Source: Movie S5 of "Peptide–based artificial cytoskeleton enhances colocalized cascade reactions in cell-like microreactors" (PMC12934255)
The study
The authors make cell-sized water-in-oil droplets by microfluidics. Inside them a short peptide, FFM (phenylalanine-phenylalanine-methionine), self-assembles into fibers when the pH is raised. They test how this artificial cytoskeleton and the droplet size relate to a two-enzyme reaction. No living cells are filmed.

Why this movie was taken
It compares droplets of three mean diameters, 86 µm (left), 49 µm (middle) and 31 µm (right), all prepared with the peptide cytoskeleton and the same enzyme and substrate concentrations, with 5 mM glucose. Glucose oxidase uses glucose and oxygen to make hydrogen peroxide; horseradish peroxidase uses the peroxide to turn Amplex Red into fluorescent resorufin. The images are from a fluorescence microscope; the yellow signal is taken to be resorufin, although the movie does not label it. The reaction starts when the two aqueous streams mix, just before droplets form. Frames were acquired every 3 min, from 9 to 100 min; an arrow below the panels marks time. No scale bar is visible in the frames.

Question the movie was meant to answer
Does the time course of product formation depend on droplet size, and if so, how?

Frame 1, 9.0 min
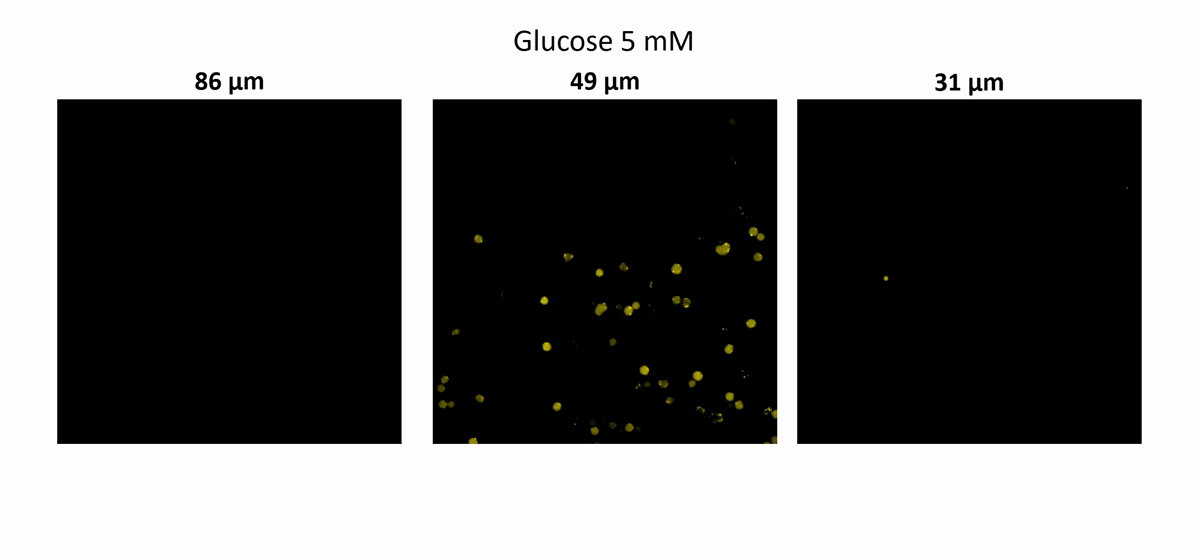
Each droplet is a cell-sized aqueous compartment in oil, holding FFM fibers that stand in for a cytoskeleton and a two-enzyme relay. Glucose oxidase passes electrons from glucose to oxygen, making hydrogen peroxide, and horseradish peroxidase uses that peroxide to oxidise Amplex Red to resorufin, so brightness should report accumulated product rather than instantaneous rate. With equal starting concentrations, size alone should not change a well-mixed, sealed reaction. It could matter through surface-to-volume ratio, nearly threefold higher at 31 than at 86 µm: oxygen entering from the oil (air-saturated water holds only about 0.25 mM, far below 5 mM glucose), enzyme adsorption at the interface, dye loss to oil, or how the fibers pack and hold enzymes. The movie tests whether size matters, but cannot by itself separate these causes.

At 9 min, the 49 µm population already holds detectable resorufin: dozens of droplets glow, unequally, so product levels or focus probably differ between them. The 86 µm population shows none, and the 31 µm population only one small spot plus a barely visible speck. The early order is therefore not simply larger or smaller is faster. The dark droplets may still be reacting below the display threshold, and because unlit droplets are invisible, their number in each field is unknown.

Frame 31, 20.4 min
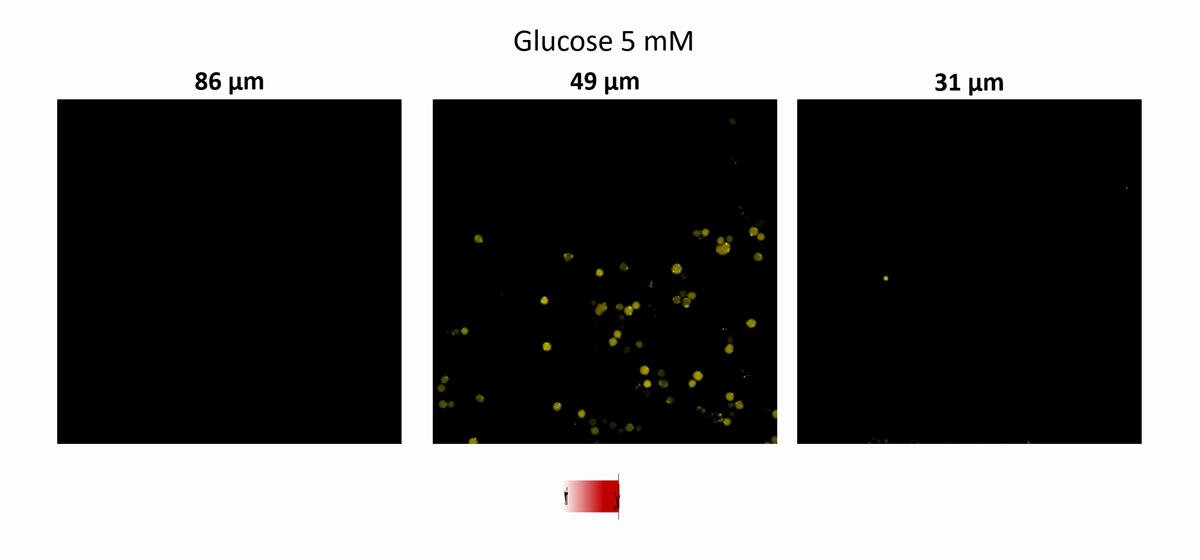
The 49 µm population now has a few more droplets with detectable resorufin, roughly 60 against 50, while the other two sizes have hardly changed. A few droplets that were dim at 9 min have brightened without moving, which fits continued peroxide production by glucose oxidase and its use by horseradish peroxidase. About a dozen others appear beside them at mixed brightness, some already as bright as established ones, so they either switched on quickly or drifted into view filled. Established droplets gain nothing and even dim slightly, so the increase comes from lagging droplets. The early ones may be nearing a limit in Amplex Red or oxygen, though display scaling could also flatten them.

The change arrives mainly as one step after a long still period, because the first image is held and the time arrow starts growing only near its end. The step is probably the second acquisition, nearer 11 or 12 min than 20, so the interval gives no reliable lag.

The 86 µm population remains dark, and the 31 µm one adds only faint specks at its edge. The lead of the middle size persists, which argues against oxygen entry through the surface as the sole control, since that should favour the smallest droplets.

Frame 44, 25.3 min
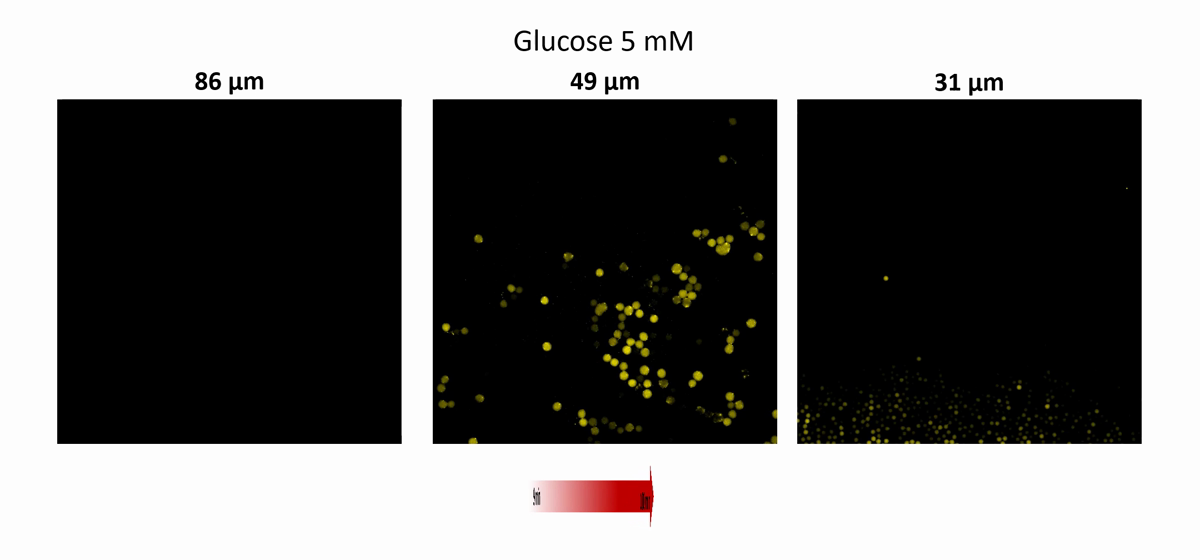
The smallest droplets now show detectable resorufin as a group, so their earlier darkness looks like a delay rather than a failed reaction. A few faint 31 µm droplets appear first, then, in the next acquisition, up to about 250 form a band that is densest and brightest along one edge of the field. Glucose oxidase and peroxidase are probably carrying many droplets past the detection threshold almost together. The graded border could reflect differences in droplet age, local oxygen supply or exchange of small molecules through the oil, but also uneven settling or focus.

The 49 µm population keeps gaining lit droplets, mostly in its central cluster. Several appear nearly as bright as their older neighbours within one acquisition, so some may have drifted into view already filled with product, and the lit count may overstate new synthesis. In the first step dim and bright droplets alike gain by a similar amount, then the bright ones slip back slightly; an optical change probably contributes, so the rise is not all resorufin.

The 86 µm population remains dark. The order of appearance so far is therefore 49, then 31 µm, still not monotonic with size.

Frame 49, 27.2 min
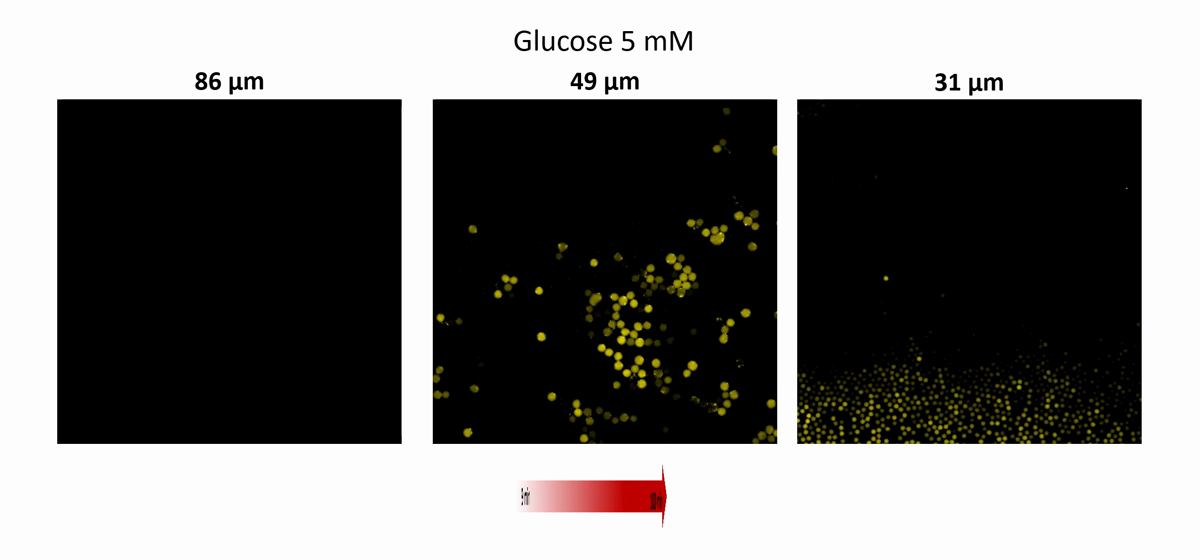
The 31 µm droplets are now building up resorufin quickly as a population. In one acquisition step, most dim droplets in the band brighten and many dark ones between them become detectable, filling in a near-continuous layer. The lit border also advances several droplet diameters into the dark region. An isolated bright droplet beyond the band stays in place at similar brightness, which argues against a general gain or focus change. Continued peroxide production and use is therefore the likely cause. The advancing border could mean that droplets farther in are the same reaction running later, or that oxygen or small molecules vary across the layer; local settling remains possible.

The 49 µm droplets shift together by about one diameter without rearranging, so the stage or the whole layer moved. A few dim droplets join the central clusters while established ones gain little, consistent with slowing near a limit. The 86 µm population is still dark.

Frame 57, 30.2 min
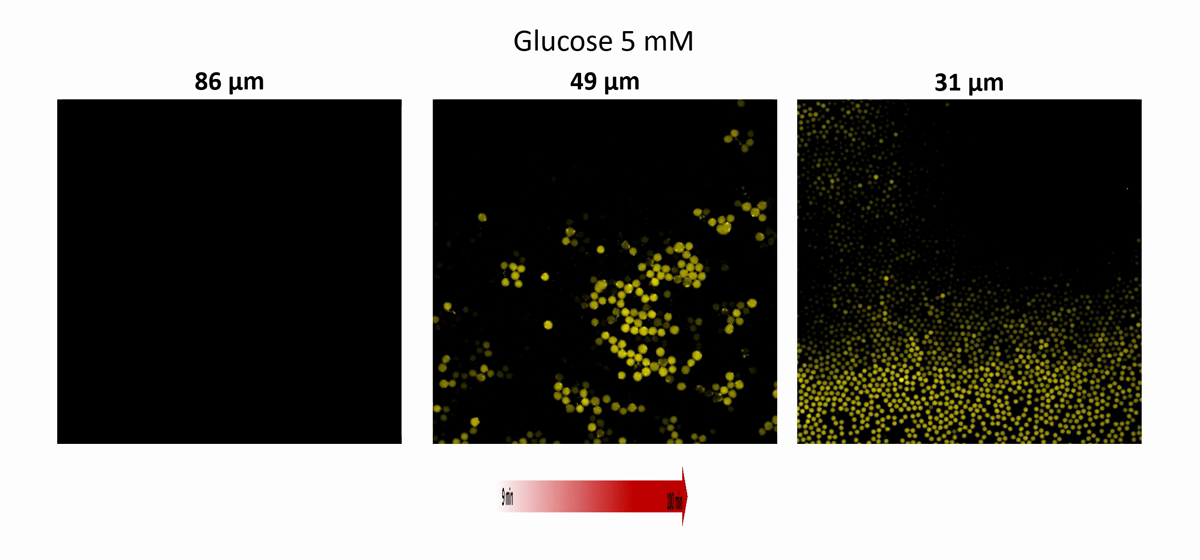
The 31 µm droplets keep accumulating resorufin, and the reaction now becomes detectable from two sides of the field. In two acquisition steps, the second larger, the original border advances into the dark region while dim droplets fill a second zone along an adjacent edge. Roughly two-fifths of the field, at the corner opposite both zones, remains dark. The droplets light up in place around the same isolated bright droplet, which makes settling or drift less likely, although uneven focus or illumination is not excluded. Oxygen or small molecules could be entering from the edges of the layer, or neighbouring droplets could differ in age.

Droplets of one size thus differ with position about as much as the sizes differ from each other, so the earlier 49-then-31 order may partly reflect where each field was imaged.

The 49 µm field jumps by about seven droplet diameters and mostly returns, with its clusters keeping their arrangement, so this is a stage or whole-layer shift that makes edge counts unreliable. Within its clusters, dim droplets gain product while bright ones change little, again suggesting a plateau or display limit. The 86 µm population shows no detectable resorufin.

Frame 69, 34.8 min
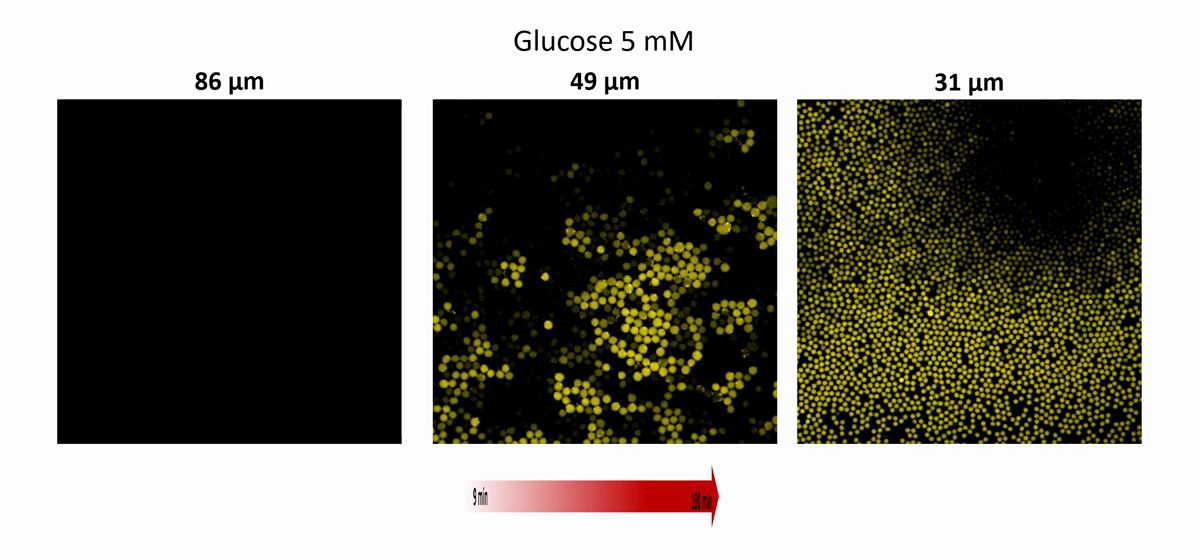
The 31 µm droplets are carrying the relay to detectable resorufin across almost the whole field, in two acquisition steps of which the second is larger. The two lit zones merge, and dim droplets then appear along a third side, leaving a dark pocket nearly enclosed by reacting neighbours. Inward closure from several sides fits oxygen or another small molecule arriving from the surroundings better than a single age gradient, though a curved focal plane or uneven illumination could mimic it. Brightness among the earlier-lit droplets also becomes more even, as expected if laggards catch up near a limit in substrate or display; resorufin exchange through oil, known from other droplet systems, could contribute.

The 49 µm population gains many dim droplets between its clusters and in the formerly dark region, while bright ones change little. Their dim first appearance favours late synthesis over drift. The smallest droplets, though later to appear, now fill their field more completely and uniformly. The 86 µm population remains below detection.

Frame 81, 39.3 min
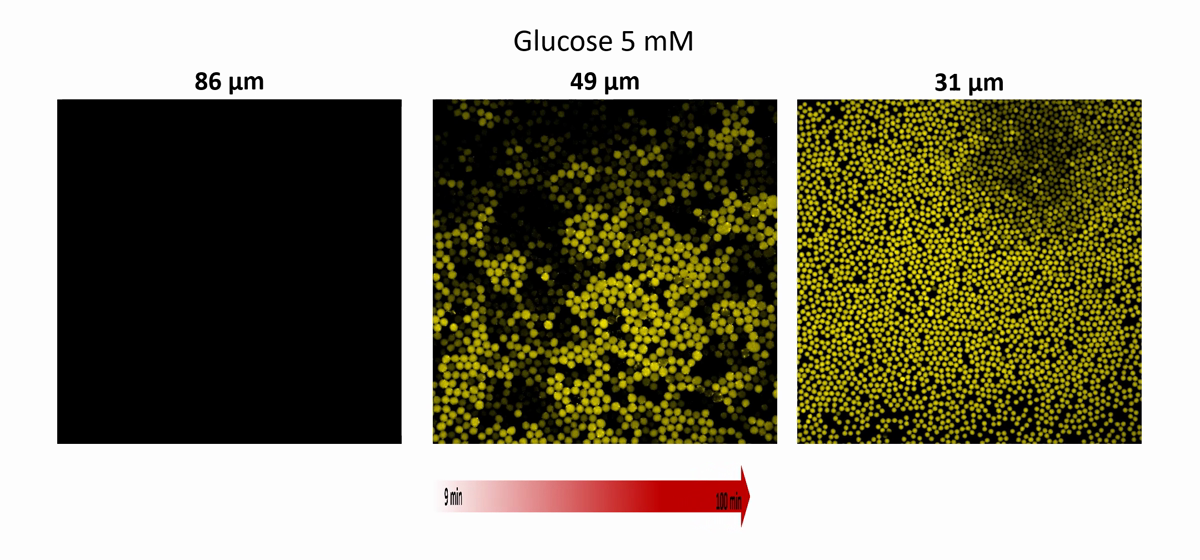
The relay is now reaching detectable resorufin in nearly every visible 31 µm droplet. In two acquisition steps, the lagging pocket shrinks from its margins and then dims in all over, its droplets brightening in place within the existing packing. Fixed shading or defocus alone becomes less likely, because the laggards gain far more than the bright droplets around them, though a display ceiling could exaggerate this catch-up. A few pocket droplets lead their immediate neighbours, so supply from outside cannot be the whole story; enzyme loading or fiber content probably varies too.

The 49 µm population also accelerates, mainly in the second step: dim droplets brighten and many new ones fill the former gaps, which therefore held slow droplets rather than only empty oil. Bright and dim droplets still touch, so any resorufin exchange through oil is too slow to even them out. The 31 µm population is more synchronous despite its later start; the 86 µm population stays below detection.

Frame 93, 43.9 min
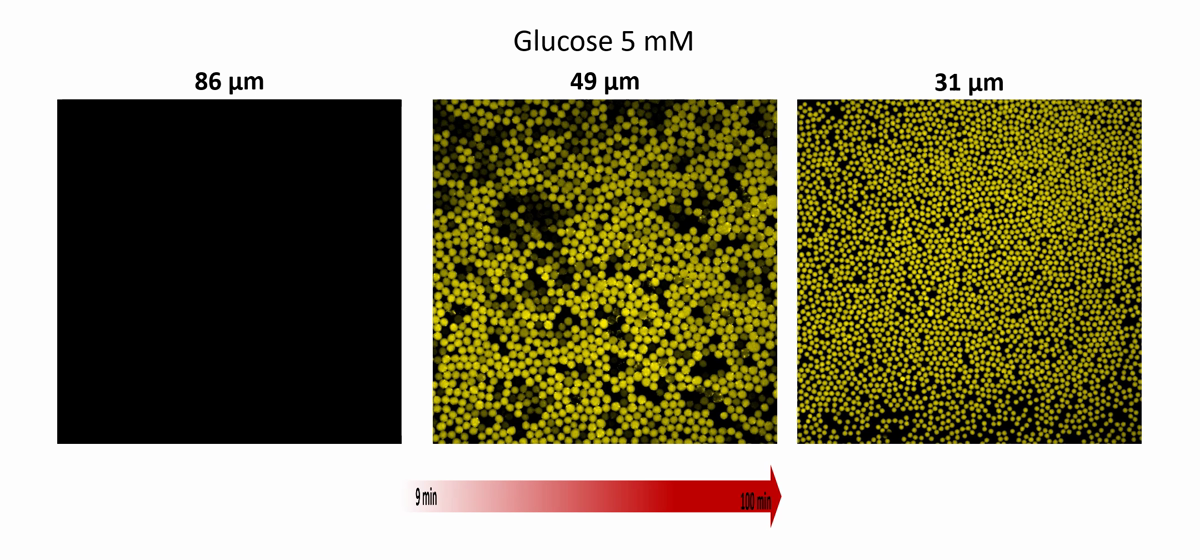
The 49 µm population is now bringing most of its laggards past detectable resorufin, in two acquisition steps of which the second is larger. Dim droplets brighten within recognisable clusters and new ones fill the gaps, leaving some dark pockets and a slower fringe along one edge. Continued peroxide supply to horseradish peroxidase is the likely driver, with droplet-to-droplet differences in enzyme, fibers or oxygen setting the delay.

Established 49 µm droplets dim slightly in the first step, then brighten in the second. My earlier suggestion that they had reached a plateau or display ceiling is therefore weakened, although a focus or gain change could contribute to this shared swing.

In the 31 µm population, the lagging pocket catches up almost entirely in the first step, and the field is then nearly even. This fits a shared limit, perhaps exhausted Amplex Red. The 86 µm population remains undetectable, but with no droplet visible, a very slow reaction cannot be told from an empty or out-of-focus field.

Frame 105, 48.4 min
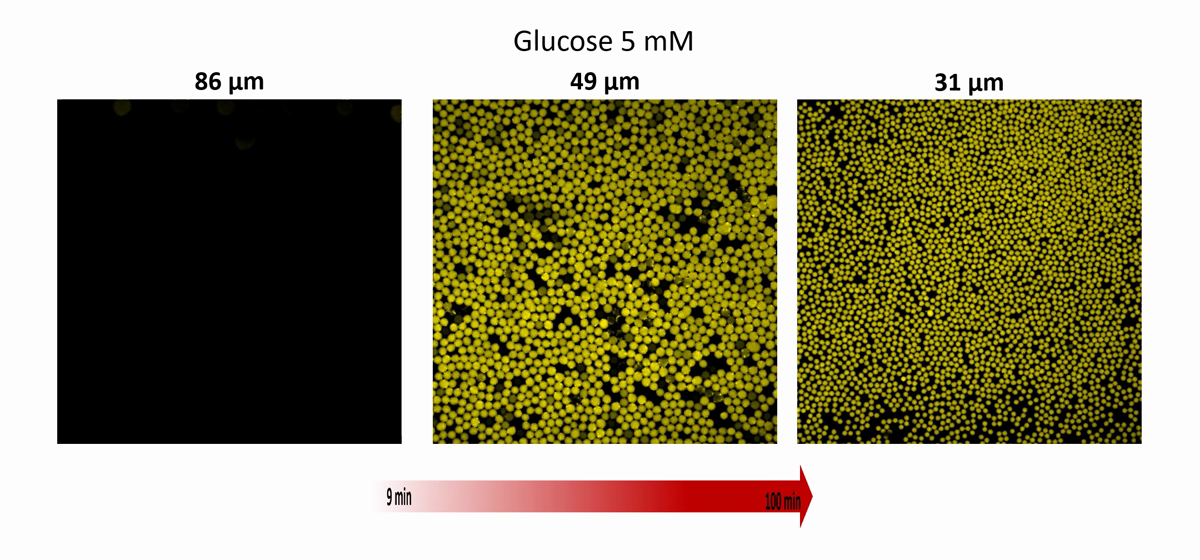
The largest droplets are now producing detectable resorufin, so their relay is delayed rather than inactive. Traces appear along one edge of the 86 µm field, then about six dim, unequal droplets emerge there in the next acquisition step. As in the 31 µm field, onset begins at a border, which fits local oxygen or small-molecule supply, though illumination, focus or drift could also favour that edge. The order of first detection is 49, 31, then 86 µm, not monotonic. By population the order is simpler: half of the 31 µm droplets were lit by about 31 min and half of the 49 µm ones only by about 38 min, so the early 49 µm droplets were a small minority.

The 49 µm laggards catch up in the same two steps: the slow fringe and dark pockets fill with droplets brightening in place, and the field becomes nearly even. Established droplets dim slightly in the first step while laggards gain, so a uniform gain change cannot explain both. Resorufin exchange through oil, which I judged too slow, may contribute, as may bleaching or peroxidase over-oxidising resorufin.

The 31 µm population dims by only a few percent, consistent with a plateau, probably from exhausted Amplex Red.

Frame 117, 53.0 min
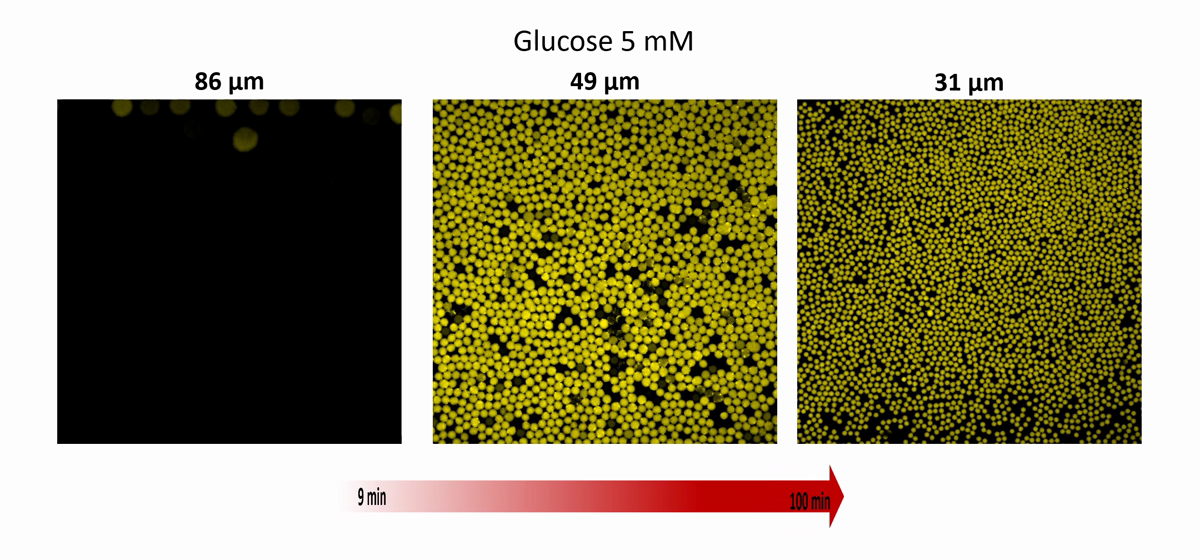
The largest droplets are now accumulating resorufin in earnest, though only along the border where they first became detectable. In two acquisition steps, the first six 86 µm droplets brighten in place and several neighbours appear between them, with the earliest still among the brightest. This stepwise gain without movement favours continued peroxide production and use over drift, and shows that part of the dark field held slow droplets; the rest remains unknown. One droplet first shows only a crescent of signal, then fills to a nearly whole disc. Free resorufin should cross 86 µm within seconds, so the crescent may reflect dye held by unevenly packed fibers, or merely shading near the detection threshold.

The 49 µm population is finishing: its slow fringe evens out and a few laggards brighten, while most remaining gaps stay black and are probably oil. The 31 µm population dims by about 6% together and gains nothing, supporting a plateau with a small optical swing. The largest droplets are therefore slowest so far, but the two smaller sizes converge despite different onsets.

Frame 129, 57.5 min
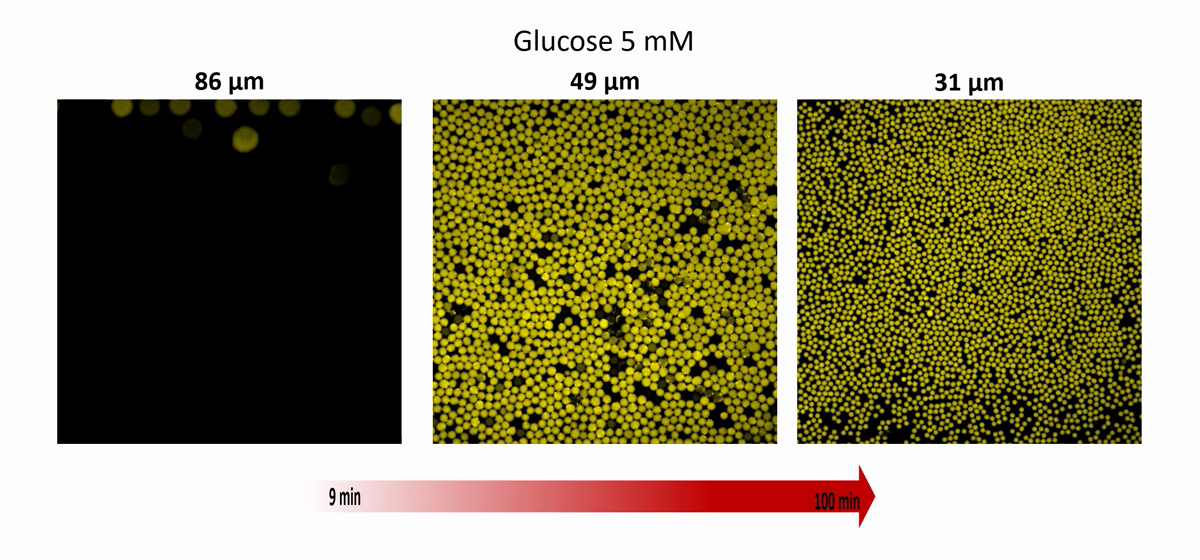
The largest droplets continue to accumulate resorufin, and the reaction is now detectable slightly deeper in their field. In a single acquisition step, 86 µm laggards at and just inside the border go from barely visible to dim discs, and one new droplet appears about three diameters further in. They brighten in place, which fits continued glucose oxidase and peroxidase turnover. This inward progress is sparse, without the continuous front of the 31 µm layer, so local supply may set the general order while enzyme or fiber loading sets each droplet's delay.

The new droplet's signal is patchy and incomplete, like the earlier crescent. Uneven fibers holding dye could explain this, but a dim signal near threshold could too.

The 49 µm population barely changes, and the 31 µm population brightens together by nearly a tenth, regaining its recent dip; that shared swing is probably optical. Both remain consistent with a plateau, probably from spent Amplex Red. A few 49 µm droplets beside gaps stay dim among bright neighbours, so any resorufin exchange is incomplete, or these droplets lie out of focus.

